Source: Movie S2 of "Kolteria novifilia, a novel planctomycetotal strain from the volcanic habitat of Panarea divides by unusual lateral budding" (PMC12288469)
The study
The authors describe a new bacterial isolate of the phylum Planctomycetota from a shallow-sea hydrothermal vent area near Panarea, Italy. They characterise its phylogeny, physiology, cell structure and genome, and use live imaging to compare how it and other planctomycetes reproduce.

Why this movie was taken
It is one of three time-lapse movies, each of a different planctomycete, and shows a comparison species, Gemmata obscuriglobus, not the new isolate. No genetic change, drug treatment or fluorescent marker is described; this is transmitted-light microscopy (phase contrast or differential interference contrast; which one is not stated for this movie), so colours and bright halos are optical, not reporters. Methods give a 100× oil objective, with cells in a microfluidic plate under constant medium flow or on a 1% agarose pad; which was used here is not stated. Single panel. Scale bar 2 µm, bottom right. The first frame has no clock; the last is marked 15 h, top right. The frame interval is not stated. Other objects in the field are not identified by the paper.

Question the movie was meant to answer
How does a cell of this species reproduce, and what changes in shape, size and internal appearance can be seen over time?

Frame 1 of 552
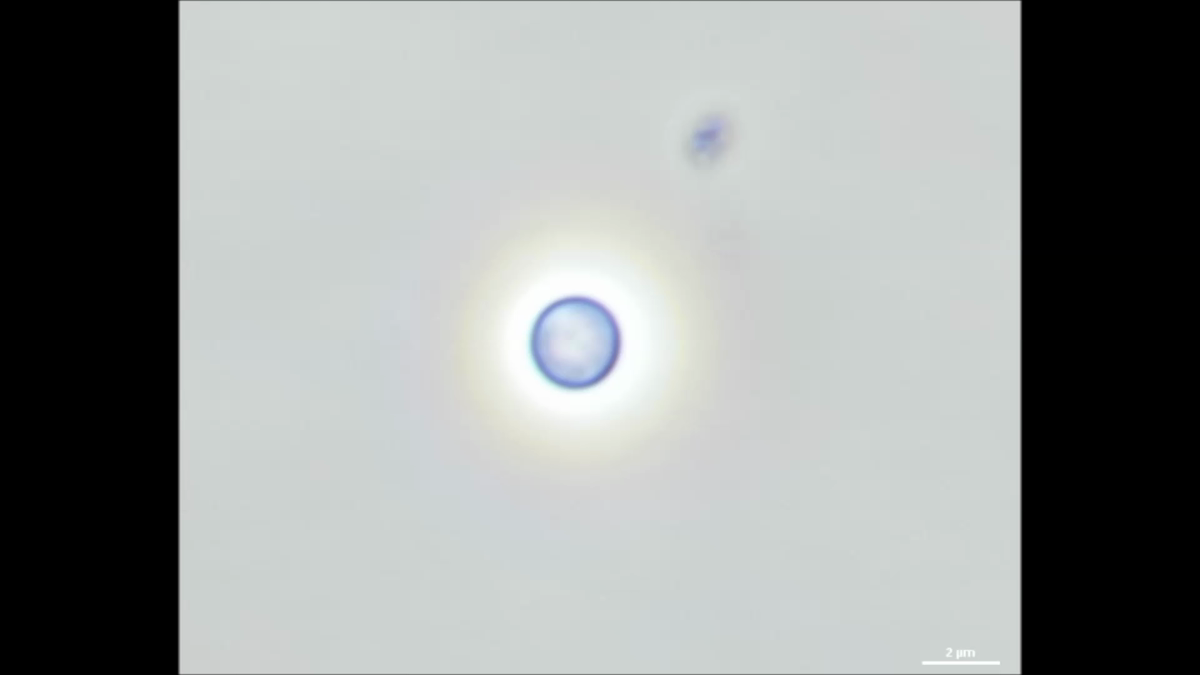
A single Gemmata obscuriglobus cell sits between divisions, or at least before any visible outgrowth: it is almost a perfect sphere about 2.3 µm across, with a smooth, unbroken outline and no bud or constriction. From other work, this planctomycete has a Gram-negative type of envelope, with an outer membrane, a thin peptidoglycan wall and an inner membrane that folds deeply into the cell, enlarging the periplasm around a highly condensed nucleoid. Those parts cannot be resolved here; the slightly uneven interior could reflect them, but the strong halo only shows that the cell is optically dense against the medium.

The species lacks FtsZ, the tubulin-like protein that builds the division ring in most bacteria. It is known to reproduce by budding: new envelope is inserted at one site, a daughter swells outward while the mother largely keeps her shape, DNA passes through the neck, and the two separate. Generations take many hours, so a 15 h recording could hold about one cycle.

The movie tests where growth occurs, whether the mother's size stays constant, and how the daughter matures. The round shape fits turgor acting on an evenly yielding wall, with no preferred growth site yet visible. The small out-of-focus object nearby is unidentified.

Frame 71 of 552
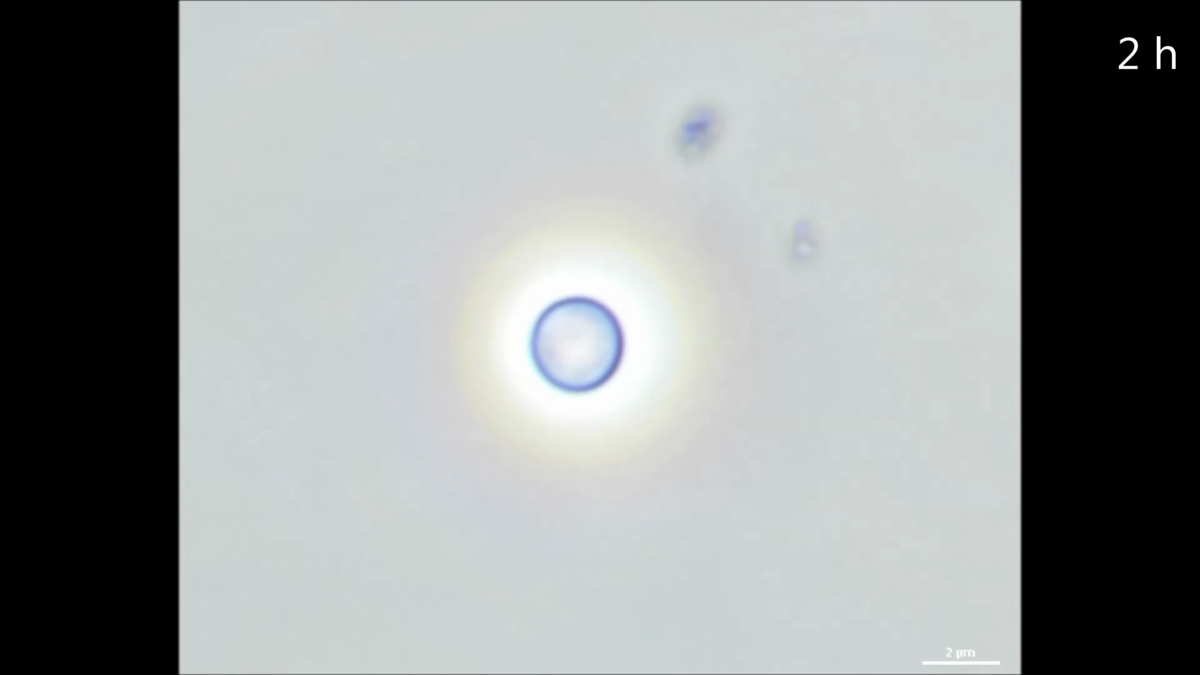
The cell is still in a pre-budding phase as far as its outline shows, but it seems to be growing slowly as a whole. Over roughly 2 h its diameter increases by about 3%, a small but steadily progressive change that would mean nearly 10% more volume if the cell stays spherical. Its interior brightens just as steadily, and a change in optical contrast can shift an apparent edge, so the real gain may be smaller.

The outline remains round and smooth, so envelope material is probably being added around much of the surface, with turgor spreading the wall evenly. Any budding machinery that has been placed at one site has not yet deformed the envelope in profile. The cell may be building up mass and copying its chromosome before committing to a bud, but neither process can be seen here.

The small fixed body nearby keeps its contrast while the cell pales, so a focus drift of the whole field is an unlikely cause. More dense material in the light path, from a thicker or more massive cell or an outgrowth hidden above or below it, or a slight rise of the cell itself, would fit better. This is not evidence of nucleoid movement. A second small, unidentified object has appeared away from the cell, with no visible connection to it, so it is not a bud.

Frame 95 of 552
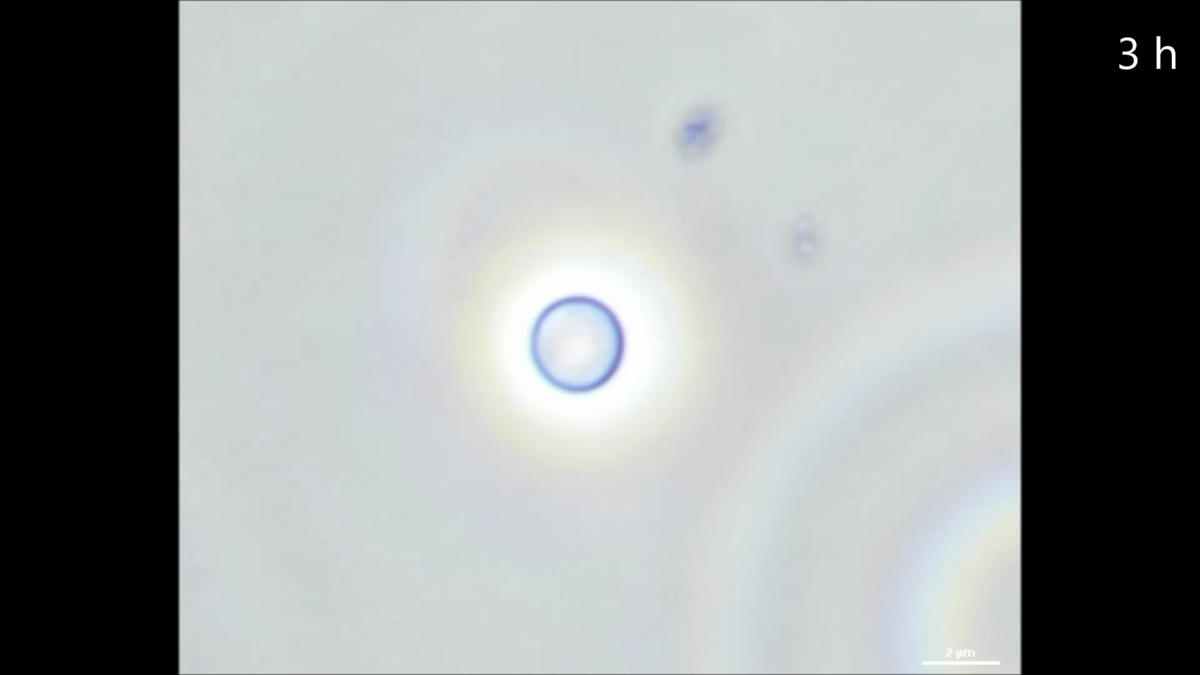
The mother cell has not visibly changed: over this interval of well under an hour she stays the same size within measurement error, and her outline is still round and smooth with no bulge or neck. The slow enlargement suggested earlier is neither confirmed nor ruled out, because growth at that rate would widen her by only about 1% here.

The wall still seems to yield evenly to turgor, so any site chosen for a bud has not yet begun to push outward. The cell may be making envelope and copying DNA in preparation, but neither can be seen. Her paler centre persists without a clear change in pattern, giving no evidence of nucleoid movement.

The broad rings that appear beside her are diffraction from something far out of focus, perhaps a drifting cell or particle, and not material released by her. The two small objects stay in place and separate from her.

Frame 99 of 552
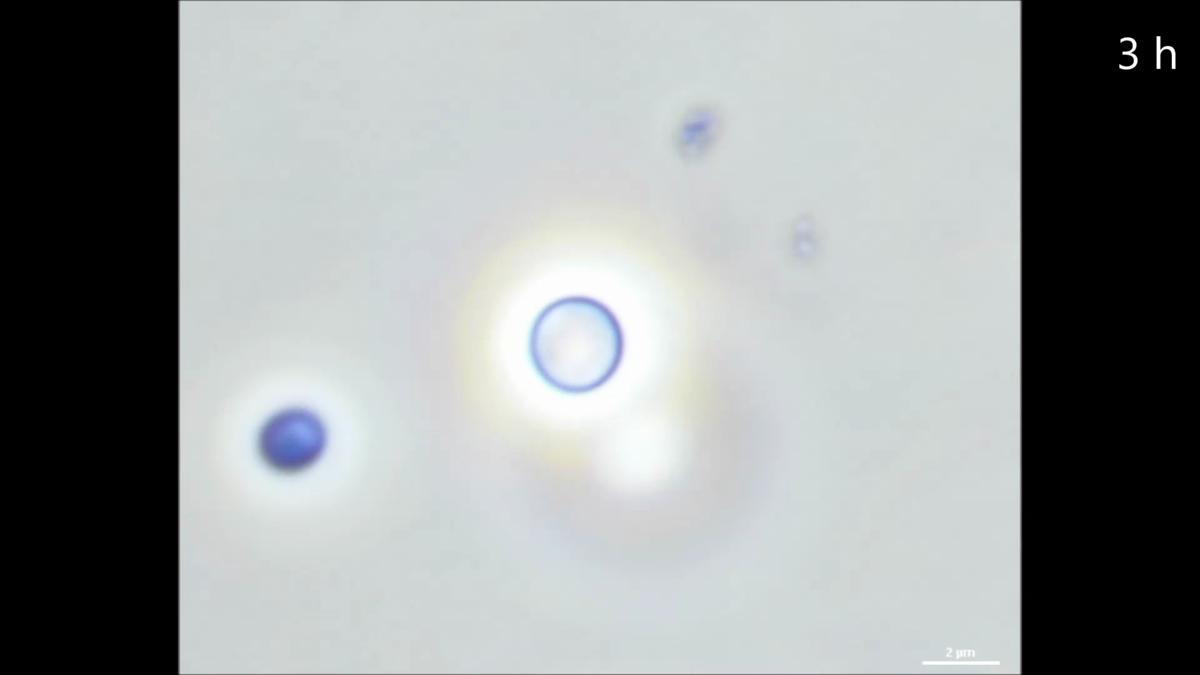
The mother cell still shows no sign of budding. She stays round and about 2.4 µm across with an unbroken outline, so no envelope site has visibly begun to yield.

What changed is her company. A second, compact, slightly oval body about 1.7 µm long now lies roughly 8 µm from her, with clear medium between them. It arrived at full size within minutes, far too fast for growth, so it was carried in, swam in or settled, and it is not her daughter. It could be another *Gemmata* cell: in earlier work, single cells of this species carried a tuft of flagella and were motile between rounds of budding (PMC2656463). Its identity here remains a guess. It looks dark while she looks pale, perhaps because they differ in thickness, density or height in the focus.

The bright blur beside her is probably another object out of focus; her intact outline argues against a bud. The broad rings have gone, supporting a drifting source.

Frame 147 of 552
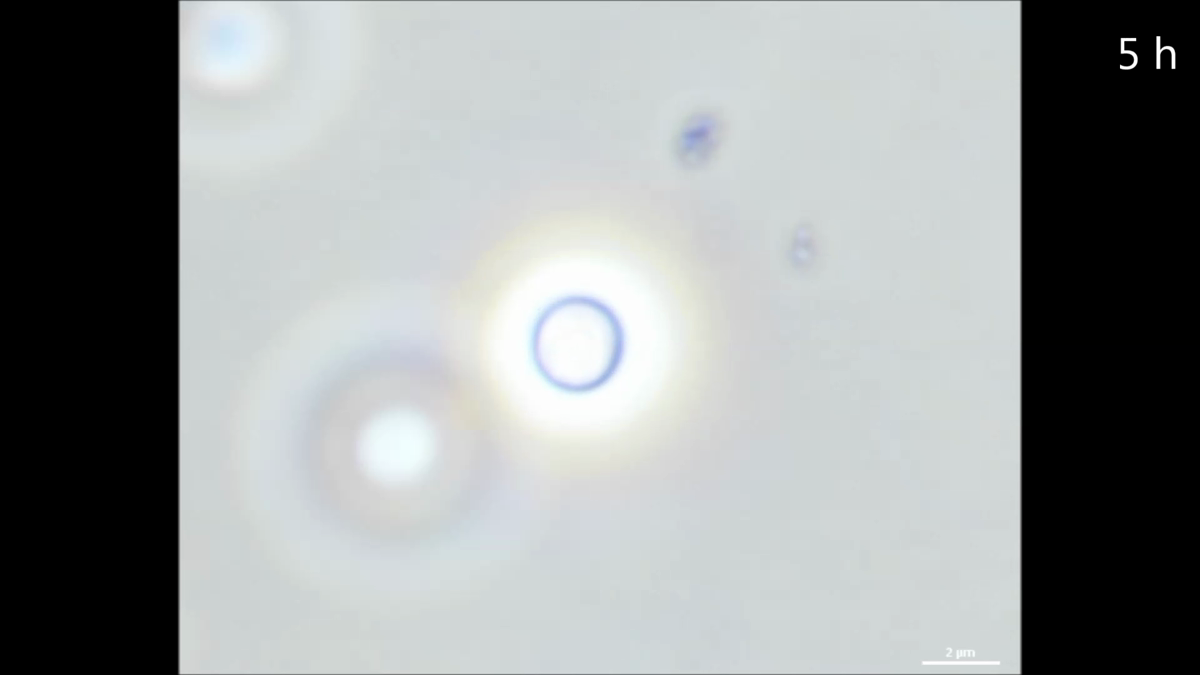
The mother cell shows no bud in profile as the clock turns to 5 h. She remains about 2.4-2.5 µm across, with no bulge or neck, and she has not measurably widened since the 3 h label. The slight enlargement suggested earlier has therefore levelled off, which makes steady whole-cell growth less convincing. She may be copying DNA or assembling budding machinery without adding much width, but an idle or lagging cell would have the same outline.

Her interior has become steadily paler until it is almost as bright as her strengthening halo. The small fixed bodies nearby keep their contrast throughout, so a slow focus drift of the field does not explain this. Something about the cell itself is changing: she may be getting thicker or denser along the light path, she may be lifted relative to the surface, or an outgrowth may be forming above or below her, where it would not break her outline. The image cannot yet decide among these.

The dark oval body left within minutes, which confirms it was never attached to her. Other out-of-focus objects come and go, and the two now visible lie clear of her outline. They are probably cells or particles swimming or carried through liquid at other depths, while she stays put, presumably held against a surface.

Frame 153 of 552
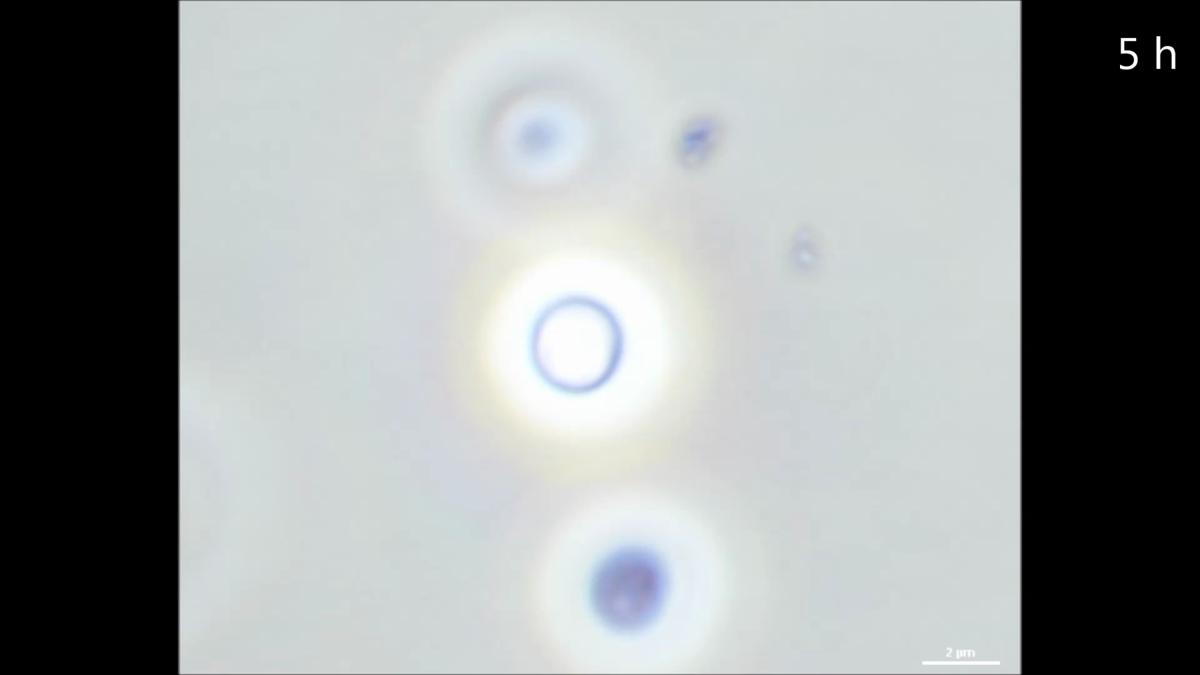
The mother cell remains in her pre-budding state. She is still about 2.3-2.5 µm across with no bulge or neck, and the interval, roughly 10 minutes, is too short for measurable envelope growth. She is very slightly longer in one direction, but she already was at the start of it, so this does not mark a new growth site.

Another full-sized body, round to slightly oval and about 2 µm wide, has arrived some 6 µm from her with clear medium between them. It appeared far too quickly to be her bud. Its size fits another *Gemmata* cell, probably swimming or carried by liquid, though its identity and path cannot be established. Its uneven interior may reflect internal structure, but it is too blurred to interpret.

Other bodies at different depths also change place while she stays fixed. Each looks dark or pale probably according to its height in the focus, so her own paleness says little about her contents.

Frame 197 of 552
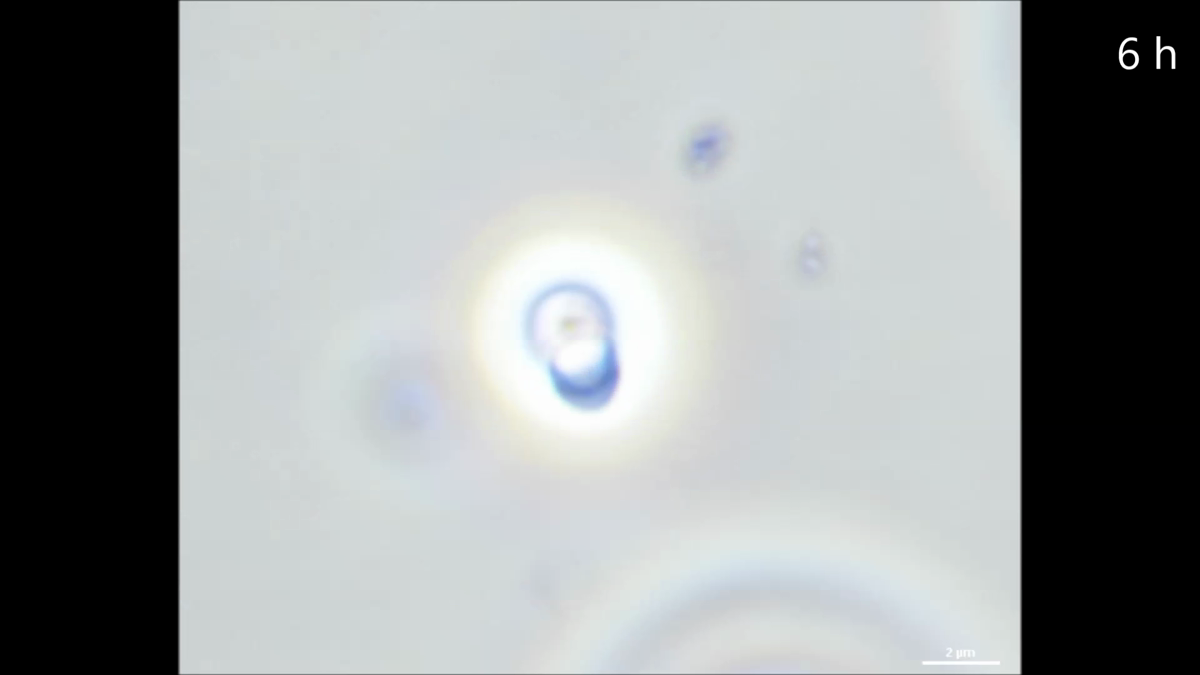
The mother cell now appears to carry a large bud, about 1.8 µm wide against her own 2.3 µm, making a two-lobed body about 3.3 µm long with the lobes overlapping in view. For most of the interval she changes only subtly, lengthening slightly while the future bud side darkens. The lobe then comes into view within roughly fifteen minutes, much too fast for that much envelope to be built: from earlier time-lapse work, this species takes about 12 h from bud initiation to separation (PMC2656463).

More likely, the bud had already grown along the line of sight, hidden above or below her, and the pair tipped sideways. Her body has shifted about half a micrometre away from the lobe relative to the small fixed object, as rolling would produce. Her long, gradual paling fits this too: a bud stacked in the light path would add optical thickness, and her interior starts to regain grey detail just as the lobe swings out. A passing cell landing on her is possible, but the earlier darkening on that side favours an attached daughter.

My earlier "pre-budding" reading is therefore doubtful: her unbroken outline could not exclude a hidden bud. The neck is unresolved, and the dark spot in her centre may be optical.

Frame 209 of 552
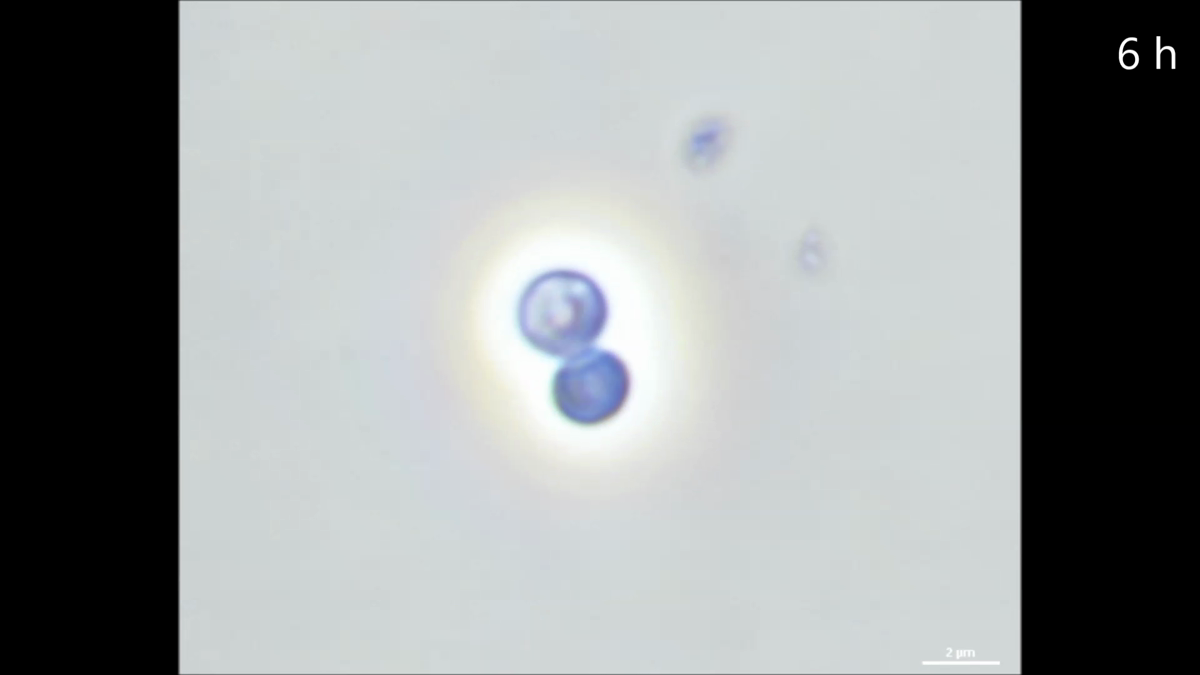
The mother and her daughter have almost finished tipping over and now lie side by side, meeting at a narrow junction. The daughter swings out from under or over the mother within about 10 minutes, and over the next 10 the centres separate by only a further 0.1 µm or so. That quick settling fits rolling onto a flat side, not growth, and supports the hidden-bud reading. A cell that had landed on her would be harder to reconcile with the two moving apart only until they just touch, but it is not excluded.

The mother's interior, almost white before, darkens sharply during the same swing, while the small fixed body keeps its contrast. Her long paling therefore probably came from having the growing bud stacked in her light path, or from being lifted by it, and ended when the stack fell over.

The daughter is about 2.0 µm wide against the mother's 2.3 µm, or roughly two-thirds of her volume if both are spheres. The mother has kept her size while most of the daughter was built, as budding predicts, though when it began is hidden. Whether the junction is an open neck or a completed partition cannot be resolved. The daughter looks darker, perhaps from denser contents or her height in focus. The mother's changed central pattern follows the tilt, so it probably does not show moving DNA.

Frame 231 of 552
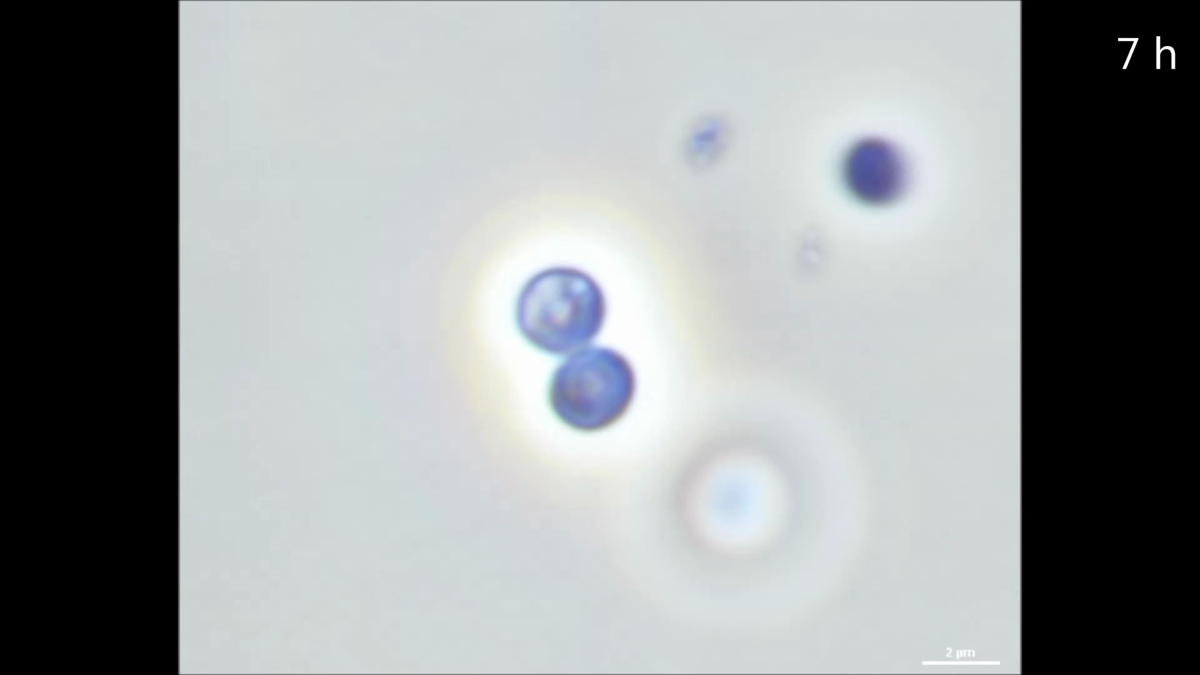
The daughter is still enlarging beside the mother, while the mother holds her size. In a little over half an hour the daughter widens from about 1.95 to nearly 2.2 µm, gradually rather than in a jump, while the mother stays near 2.25 µm. If both are spheres, the daughter gains roughly a third in volume and nears the mother's own. A small focus shift may inflate that figure, but the steady increase fits real growth, and the two centres move about 0.1 µm apart, as swelling at a fixed contact would require.

This asymmetry is what budding predicts: new envelope goes into the daughter rather than the mother. The mother may be supplying material through an open neck, or the daughter may already be growing on her own; the narrow junction does not show which. The daughter's round outline suggests growth spread over her surface under turgor. There is no gap yet to show separation.

The dark body that has just arrived lies clear of the pair and is not offspring seen leaving it.

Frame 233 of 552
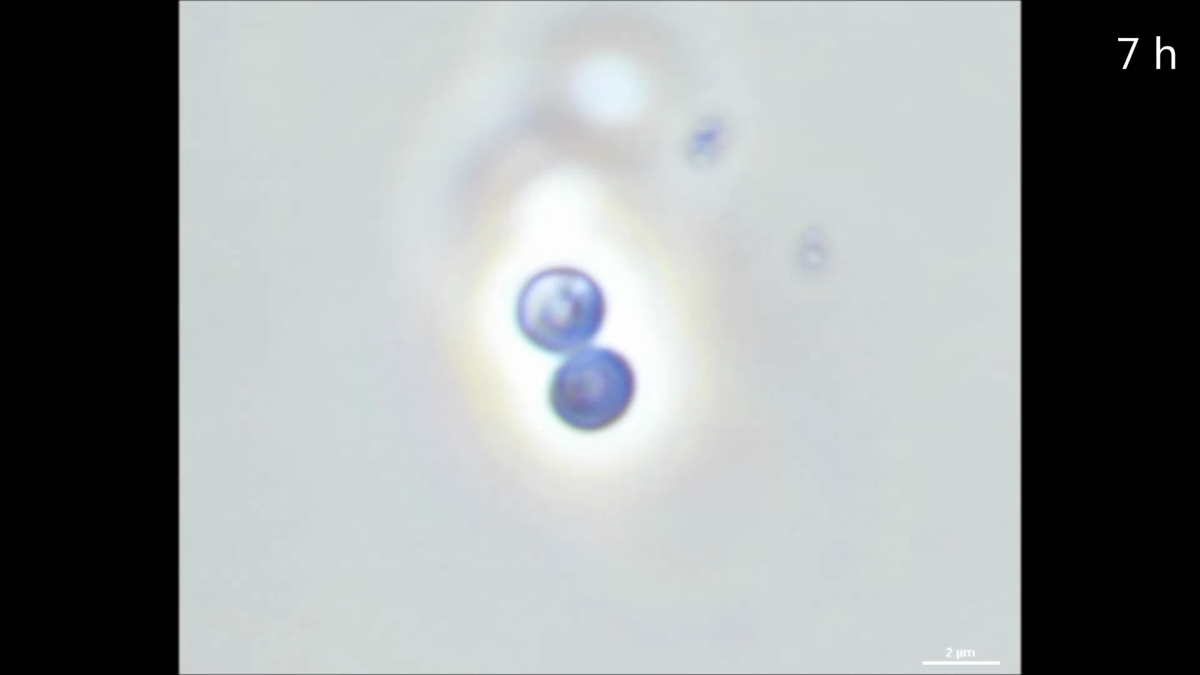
The mother and daughter have not visibly changed: in roughly 5 minutes both keep their size, position and narrow junction. That is expected, because even the daughter's recent growth rate would widen her by only about 0.03 µm in this time, too little to detect. There is still no gap to show that they have separated.

The dark body that had just arrived is already gone, confirming that it was a brief visitor, while the pair has not shifted. The mother and daughter are therefore probably stuck to a surface, and the visitors are cells or particles swimming or carried past. A blurred bright body now lies beyond the mother, on the side away from her daughter. It is at another depth, so it is not a second bud.

The mother's interior shows slightly stronger light and dark patches. Stray light from that body could cause this, so it is not evidence that her nucleoid or membranes have rearranged.

